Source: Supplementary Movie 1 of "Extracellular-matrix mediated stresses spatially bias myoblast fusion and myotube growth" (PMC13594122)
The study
The authors grow primary muscle progenitors (myoblasts) from the hindlimbs of 11-day-old chicken embryos. They film the cultures and study how cell orientation, mechanical stress and the extracellular matrix relate to the fusion of myoblasts into multinucleated myotubes.

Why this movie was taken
It is part of the basic description of the culture; no drug treatment is stated for it. Cells were plated at 70% confluency on a soft, fibronectin-coated silicone (PDMS) gel of 15 kPa. According to the methods for large-field phase-contrast imaging, filming began 6 h after seeding, just after the switch from growth to differentiation medium, at 10x, as 25-tile mosaics taken every 20 min; the file has only 59 frames, so the interval between its frames is longer (about 75 min if evenly spaced). Single greyscale panel, no fluorescent marker. The printed clock (days, hours, minutes) runs from 0d00h00m to 2d23h59m. Scale bar 500 µm.

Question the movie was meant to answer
How do the shape, arrangement and orientation of the cells across the culture change, if at all, over three days?

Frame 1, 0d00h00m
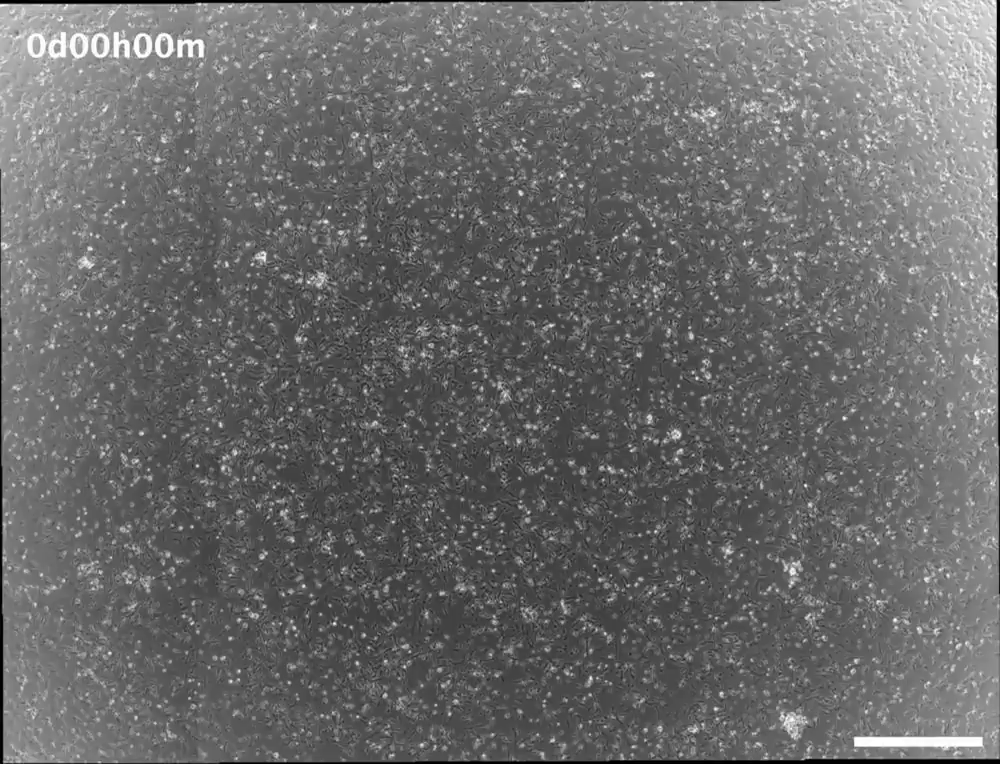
The culture consists of primary chicken myoblasts, the mononucleated progenitors that build skeletal muscle. They grip fibronectin through integrins and pull on the 15 kPa gel, which is close to the stiffness of muscle. In other myoblast cultures, removing growth factors drives cells out of the cell cycle and turns on myogenin; they elongate, align with neighbours, adhere through cadherins and merge their membranes via Myomaker and Myomerger to form myotubes. Elongated cells that crowd together can also order like a nematic liquid crystal, with aligned domains meeting at defects. The movie asks whether such order emerges here over three days, and on what scale.

About six hours after seeding, the myoblasts have attached but not yet organised. Most are short, slim spindles tens of micrometres long, pointing in mixed directions even beside one another, so there is no visible long-range alignment. Bare gel still separates many of them, as expected from subconfluent plating, leaving cells room to turn and migrate independently. Many round, phase-bright cells are scattered singly or in clumps; these are probably poorly spread, dividing or dying cells, which phase contrast alone cannot separate. No myotubes are recognisable, consistent with a population only just switched to differentiation medium.

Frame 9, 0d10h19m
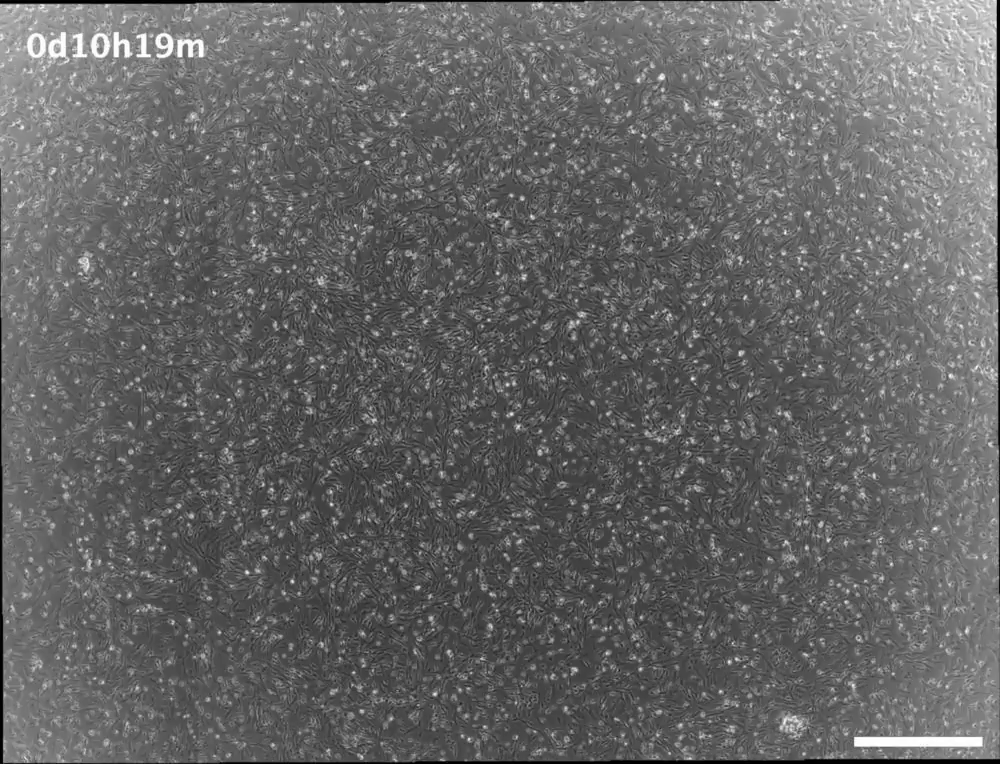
The myoblasts are spreading, elongating and beginning to align with their nearest neighbours, the first step from a scattered population toward an ordered sheet. Over ten hours the short spindles lengthen and cover much of the bare gel, although gaps remain. Small groups of cells now lie side by side, but shared direction fades within about 50–100 µm, hardly more than a cell or two, and no direction dominates the culture. This order is still weak: it rises slowly from about 6–8 h, as the gaps close. That timing suggests crowding: long cells that can no longer cross one another freely turn parallel on contact. Early differentiation probably adds to the elongation.

Most bright clumps loosen and disappear while spindles fill in around them, and isolated rounded cells fall by roughly a third. Many were therefore probably still spreading, although some may have detached. A few clumps persist. Migration, spreading and residual division could all contribute to the denser cover. Myotubes are not recognisable; the first neighbour alignment is visible before any evident fusion.

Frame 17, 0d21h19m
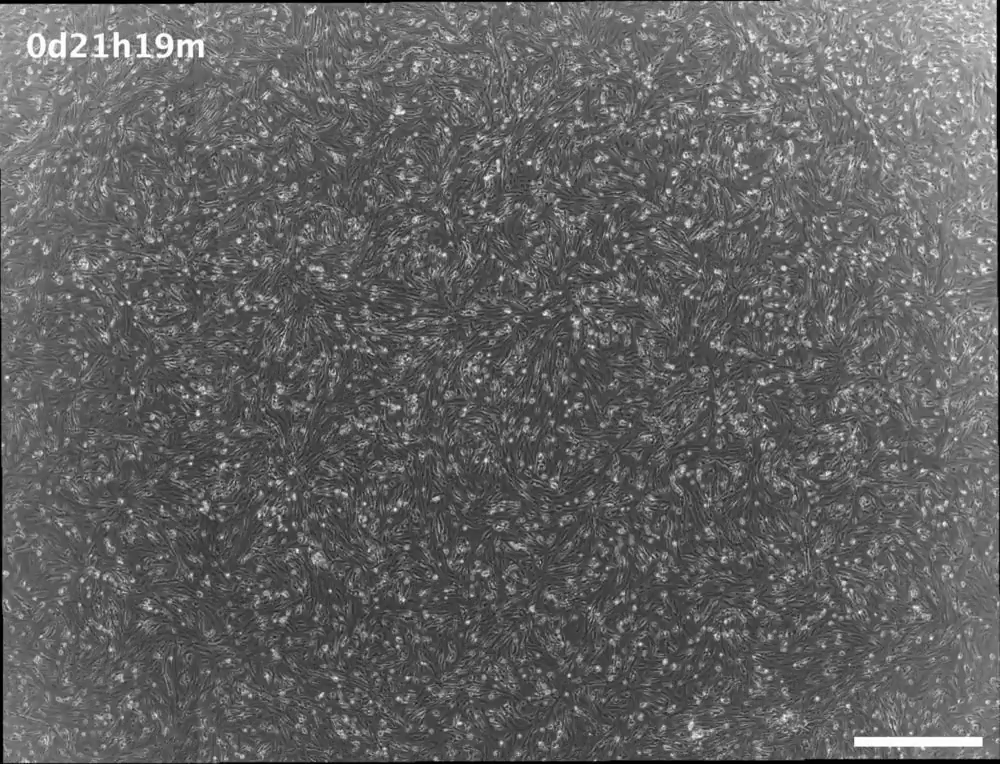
The myoblasts are extending their local order into a continuous patchwork of small nematic-like domains, as neighbouring groups turn to share a direction. Cells are now longer and nearly confluent, and typically lie parallel over about 100–200 µm, reaching nearly 300 µm in the best-ordered fans, whereas at 10 h only nearest neighbours matched. The change is gradual, becoming obvious from about 15–18 h. No direction dominates the culture: cell files bend smoothly or fan out, and some converge where domains meet. One convergence near the centre stays in place from about 18 h, so these sites, probably orientational defects, can outlast the shuffling of individual cells.

Growth of the domains as the gaps close supports crowding as the driver. Cadherin adhesion, or contact guidance by matrix the cells lay down, could reinforce it; phase contrast shows neither. The large clump near the culture's lower edge loosens as spindles spread around it. Many rounded, phase-bright cells remain within the sheet. Myotubes are still not recognisable, though early fusion between two or three cells would escape detection at this magnification.

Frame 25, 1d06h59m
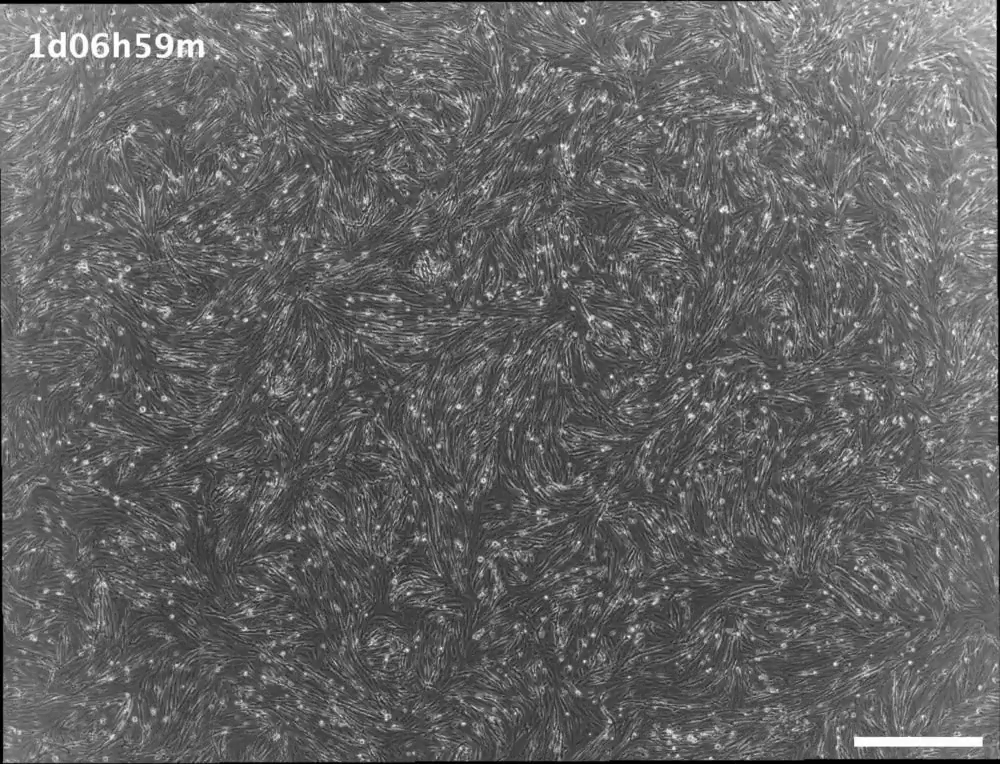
The myoblasts are consolidating their patchwork into a sharply ordered nematic-like sheet. They lengthen, many to about 100 µm, and pack into streams running roughly 250–500 µm before bending, fanning or meeting another stream. The change is progressive and fastest after about 23–25 h, when the distance over which neighbours share a direction nearly doubles within eight hours. No overall direction emerges.

Much of the new order builds on the earlier pattern: two convergences about 1 mm apart near the centre stay in place while the cells between them line up along the line joining them, and a U-shaped file below them also persists. The sheet therefore seems to anneal around long-lived probable defects, perhaps because crowding, adhesion or deposited matrix holds neighbours in place.

Rounded, phase-bright cells become much scarcer, to less than half their number at 21 h. Many probably elongate into the sheet as differentiation advances and division slows, though some may detach. Some of the longest, brightest spindles could be early myotubes, but nuclei cannot be counted here, so fusion remains unproven.

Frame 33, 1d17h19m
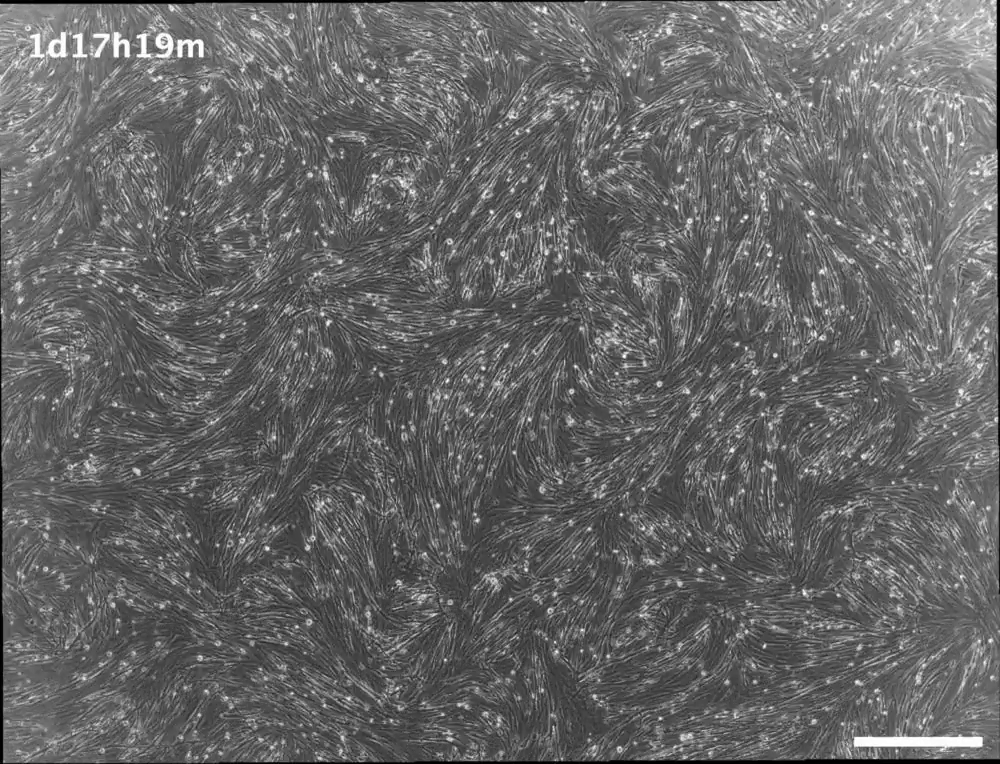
The myoblast sheet is coarsening: aligned domains merge and grow while the main probable defects stay put. Cells to the right of the central convergence, patchy at the start, turn gradually into one near-parallel stream, clear by about 1d14h. Many streams now run roughly 350–700 µm. The change is local reorientation, since the culture still has no common direction.

The two central convergences, about 1 mm apart, persist with the cells between them still joining them. By contrast, small curls beside the right-hand one are reshaped, and a broad swirl becomes distinct at the left margin. Comet-shaped (+1/2) and three-armed (−1/2) defects become fewer in step, as expected if opposite defects meet and cancel; in another movie of these cultures such a pair does meet and disappear. Neighbours that push and pull one another into line could drive this, but forces are not visible here. Persistent sites may be held by adhesion, traction or deposited matrix.

Rounded cells are now at their scarcest but remain scattered through the sheet, so differentiation, division and loss may continue together. Long spindles look increasingly continuous, compatible with early fusion, but unresolved nuclei and membranes leave end-to-end packing equally possible.

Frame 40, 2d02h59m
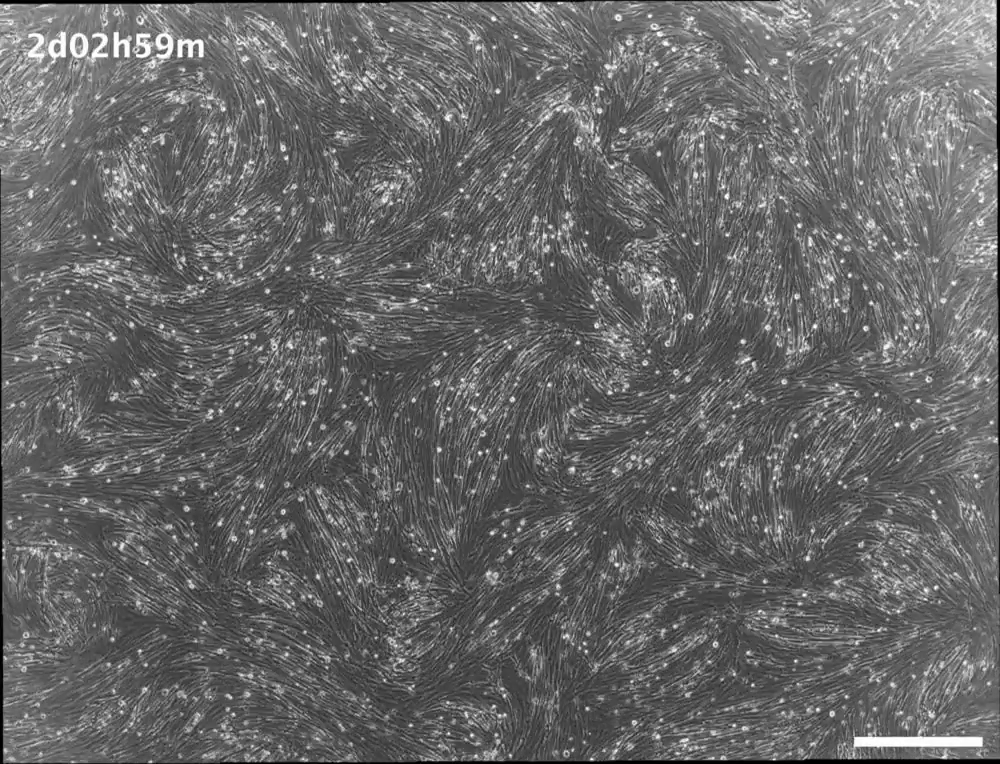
The myoblasts are still coarsening their sheet, and one long-lived convergence now opens out, so even a defect that has held for more than a day can move. At the right-hand central site, files from several directions met at a focus until about 1d22h. Over the next five hours the files below bend into a smooth arch. This arch is a comet-shaped (+1/2) defect that draws away from a three-armed (−1/2) one left near the old focus: they lie about 85 µm apart at 1d17h, 200 µm at 1d22h and 265 µm by 2d03h. The arch moves toward its open, tail side at roughly 20 µm per hour, the direction seen for mobile comet defects in contractile mouse myoblast sheets [PMC10019763]. Cell contraction could drive it, but forces are not visible. The left-hand convergence stays put.

Just beside the opening focus, cells gather into a compact, phase-bright whorl, and a similar small one persists at upper left. These cells may be thickening or piling up, as other myoblast sheets do at defects, but cell height is not measured. Around the upper-left patches, files join into a broad loop roughly 600–800 µm across, distinct from about 1d22h. Rounded, phase-bright cells become more numerous again; division, death or loosened adhesion could explain this. Fusion remains unresolved.

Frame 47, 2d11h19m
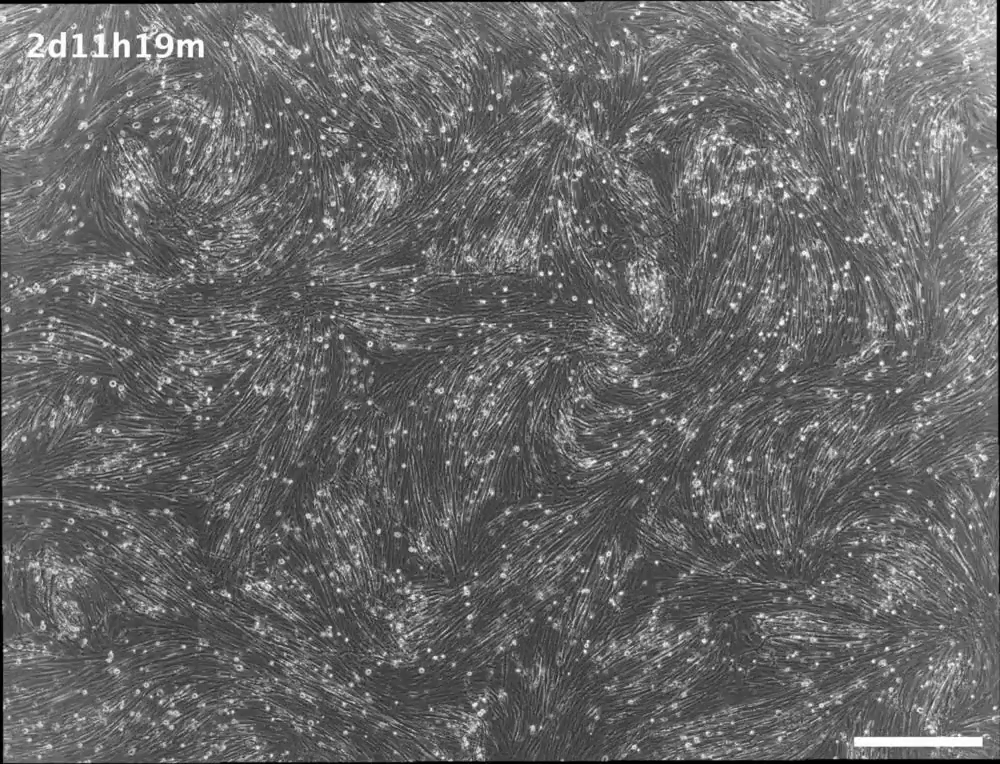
The myoblasts are still smoothing their sheet, now more by joining neighbouring streams than by building new order. Right of centre, a near-vertical stream had met crosswise files below it at a fairly sharp boundary. Over about eight hours the cells there gradually turn, so by 2d11h many files curve continuously from one stream into the other. Gradual bending between neighbours probably costs less than an abrupt mismatch, though active traction could also turn the cells. Most cells elsewhere now turn very little.

At the top of this stream, files arch over its end like a cap, and phase-bright cells gather beneath from about 2d06h. The whorl beside the opened focus narrows into a compact, elongated, brighter patch, and the upper-left loop tightens into a clearer swirl. Cells may be accumulating or thickening where curvature is strong, but rounding or weaker adhesion would also look bright. The left-hand central convergence persists, so relaxation is uneven.

Rounded, phase-bright cells continue to increase through the sheet. They could be dividing, dying or losing their grip, and fibroblasts, which persist in chick muscle cultures [PMC8173222], may be among them. No common direction emerges, and fusion remains unresolved.

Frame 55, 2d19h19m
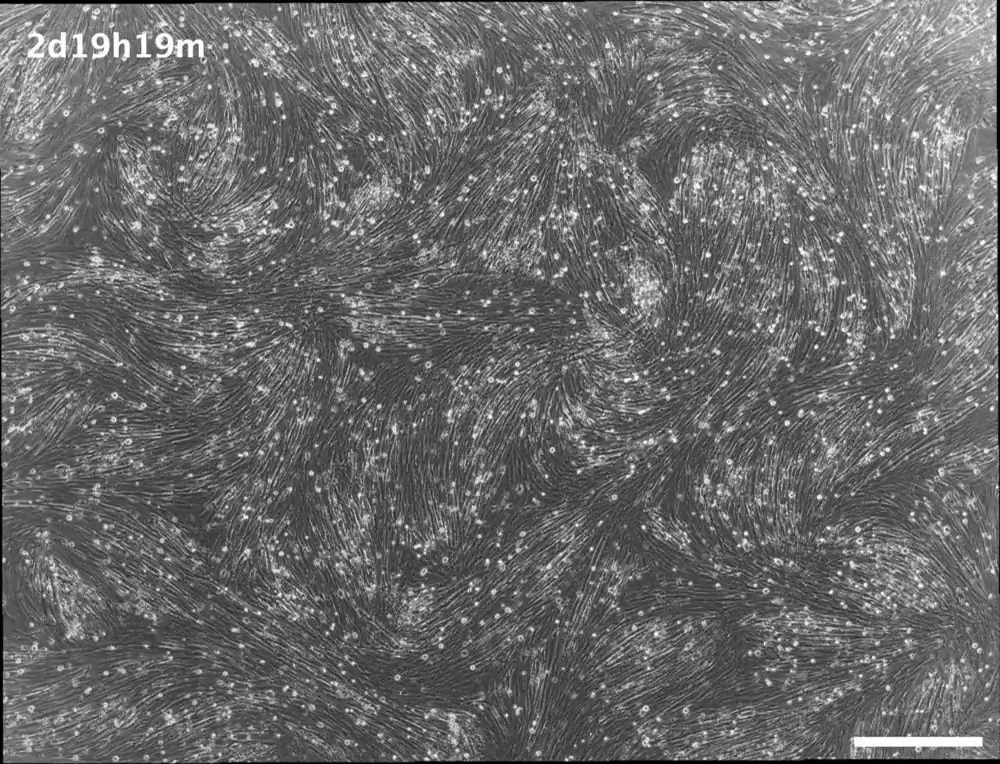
The myoblast sheet keeps its large streams and bends, as it has since about 1d20h, but still loses defects locally. Over eight hours most cells change direction by only a few degrees, yet fewer comet-shaped and three-armed defects remain and the distance over which cells share a direction grows slightly. Cancellation of close opposite defects would explain both. Under the arched cap right of centre, the phase-bright cells, patchy at 2d11h, extend down the stream and line up in near-parallel files by about 2d17h. That favours crowding or thickening of aligned cells over rounding alone.

At the cap's left shoulder, three streams meet around a darker, three-sided gap that grows more distinct from about 2d15h. The cap and gap resemble comet-shaped (+1/2) and three-armed (−1/2) defects; in neural progenitor cultures, cells accumulate at the former and leave the latter. Here three-armed sites across the sheet do show about 15% less cell texture than their surroundings, but comet cores show no excess, so bright patches mark only some of them. Neither is a density measurement.

Below the opened focus, tight curls open into a smoother fan, while the compact patch beside it persists. The left-hand convergence also holds. Crowding, adhesion and perhaps deposited matrix could restrict larger turns. Rounded cells grow more numerous still, and fusion is unresolved.

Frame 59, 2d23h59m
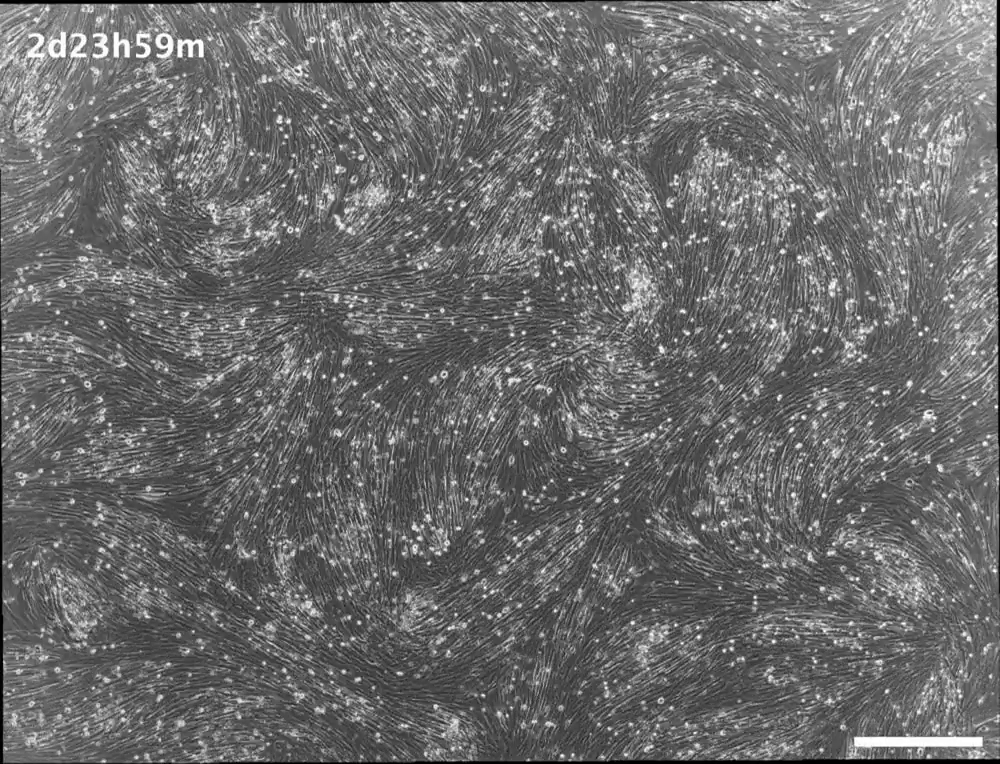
The myoblast sheet remains in a slowly changing, multidomain state: over the last five hours its streams, arched cap and three-sided gap hold their positions. Roughly one comet-shaped defect per square millimetre is left, near the lower end of the 1–4 at which mouse myoblast sheets stop annealing [PMC10019763]. The left-hand convergence softens: its comet-shaped defect and a three-armed neighbour close in and are no longer separable by the end, so they may be cancelling. Below the opened focus, a slender band of cells runs obliquely toward the compact patch across a fan of closely packed, curved files. It is sharpest around 2d21h39m–2d21h59m and fainter by the end. Crossed files could mean overlapping cell layers, as form at stationary defects in mouse myoblasts [PMC10019763], but height is not resolved. The patch itself persists.

Over three days, then, short, randomly oriented spindles have become long, parallel cells in streams of several hundred micrometres, without a culture-wide direction. Many defects disappeared, but several remain, as expected if crowding, adhesion or deposited matrix slow annealing. Rounded cells are now about twice as common as at 1d07h, so the sheet is not static in composition. Many long, continuous files are compatible with myotubes, which form in other 72-hour chick cultures [PMC8173222], yet without resolved nuclei or membranes the movie demonstrates ordering more securely than fusion.

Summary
Chicken myoblasts grip fibronectin, spread and lengthen. As they crowd, they probably turn parallel because long cells cannot easily cross one another; adhesion, traction and deposited matrix may reinforce this, but the movie does not show them. In the same study's movie with the myosin inhibitor blebbistatin, alignment stays very weak beyond about 100–150 µm, so contractility probably matters. At 0d00h the cells are short, separated spindles pointing in mixed directions, among many round cells and clumps. By 0d10h they cover much of the gel, but only nearest neighbours align. By 0d21h they are nearly confluent and share directions over 100–200 µm. By 1d07h many reach about 100 µm in streams of 250–500 µm, and by 1d17h streams run 350–700 µm. Most turning is over by about 1d20h; afterwards the sheet anneals locally. Comet-shaped and three-armed defects dwindle together, the right-hand central focus opens into one of each from about 1d20h, and neighbouring streams join by smooth bending. Rounded cells become scarce by 1d07h–1d17h, then roughly double by the end. In other 72-hour chick cultures thin myotubes appear by 48 h [PMC8173222], and a labelled movie from the same study shows broad, apparently multinucleated myotubes; here fusion cannot be confirmed.

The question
The movie answers this clearly at a descriptive level. Cells change from short spindles to long, thin ones, from separated to tightly packed, and from mixed directions to locally parallel streams. Comparing 0d00h00m with 0d21h19m shows local order emerging; 1d17h19m shows it extending over hundreds of micrometres; 2d11h19m and 2d23h59m show long-lived bends, swirls and probable defects. The distance over which orientation stays correlated grows from about 60 µm at 0d21h to 110 µm at 1d07h, 165 µm at 1d17h and 245 µm at the end. No direction ever dominates the culture. The answer is only partial for causes: this is one untreated culture on one stiffness. Fusion is not answered, because nuclei and membranes are unresolved and long files may be single cells, end-to-end cells or myotubes.

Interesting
First, the left-hand convergence is recognisable from about 18–26 h and lasts almost to the end, softening in the last hours, while the right-hand one opens as its comet-shaped half moves off. In mouse myoblasts, matrix secretion leaves some comet defects stationary while others move and cancel [PMC10019763]; the same here is a guess. Staining fibronectin over time, or reseeding on the decellularised matrix, would test it.

Second, phase-bright cells gather beneath the arched cap and in compact patches at strong bends, while a three-sided gap nearby stays darker. Across the sheet, three-armed (−1/2) sites show about 15% less cell texture than their surroundings, but comet (+1/2) cores show no general excess. Confidence is therefore moderate that cells are sparser at −1/2 sites and low that they accumulate at +1/2 ones. Nuclear labelling, confocal height and traction maps would test it.

Third, rounded cells become scarce by 1d07h, then increase from about 1d17h to the end, when the sheet is most ordered. They could be dividing, dying or loosely attached cells, perhaps including fibroblasts. The rise is clear, their identity unknown. EdU, phospho-histone H3, cleaved caspase-3 and Pax7/myogenin staining, with faster imaging, would separate these.

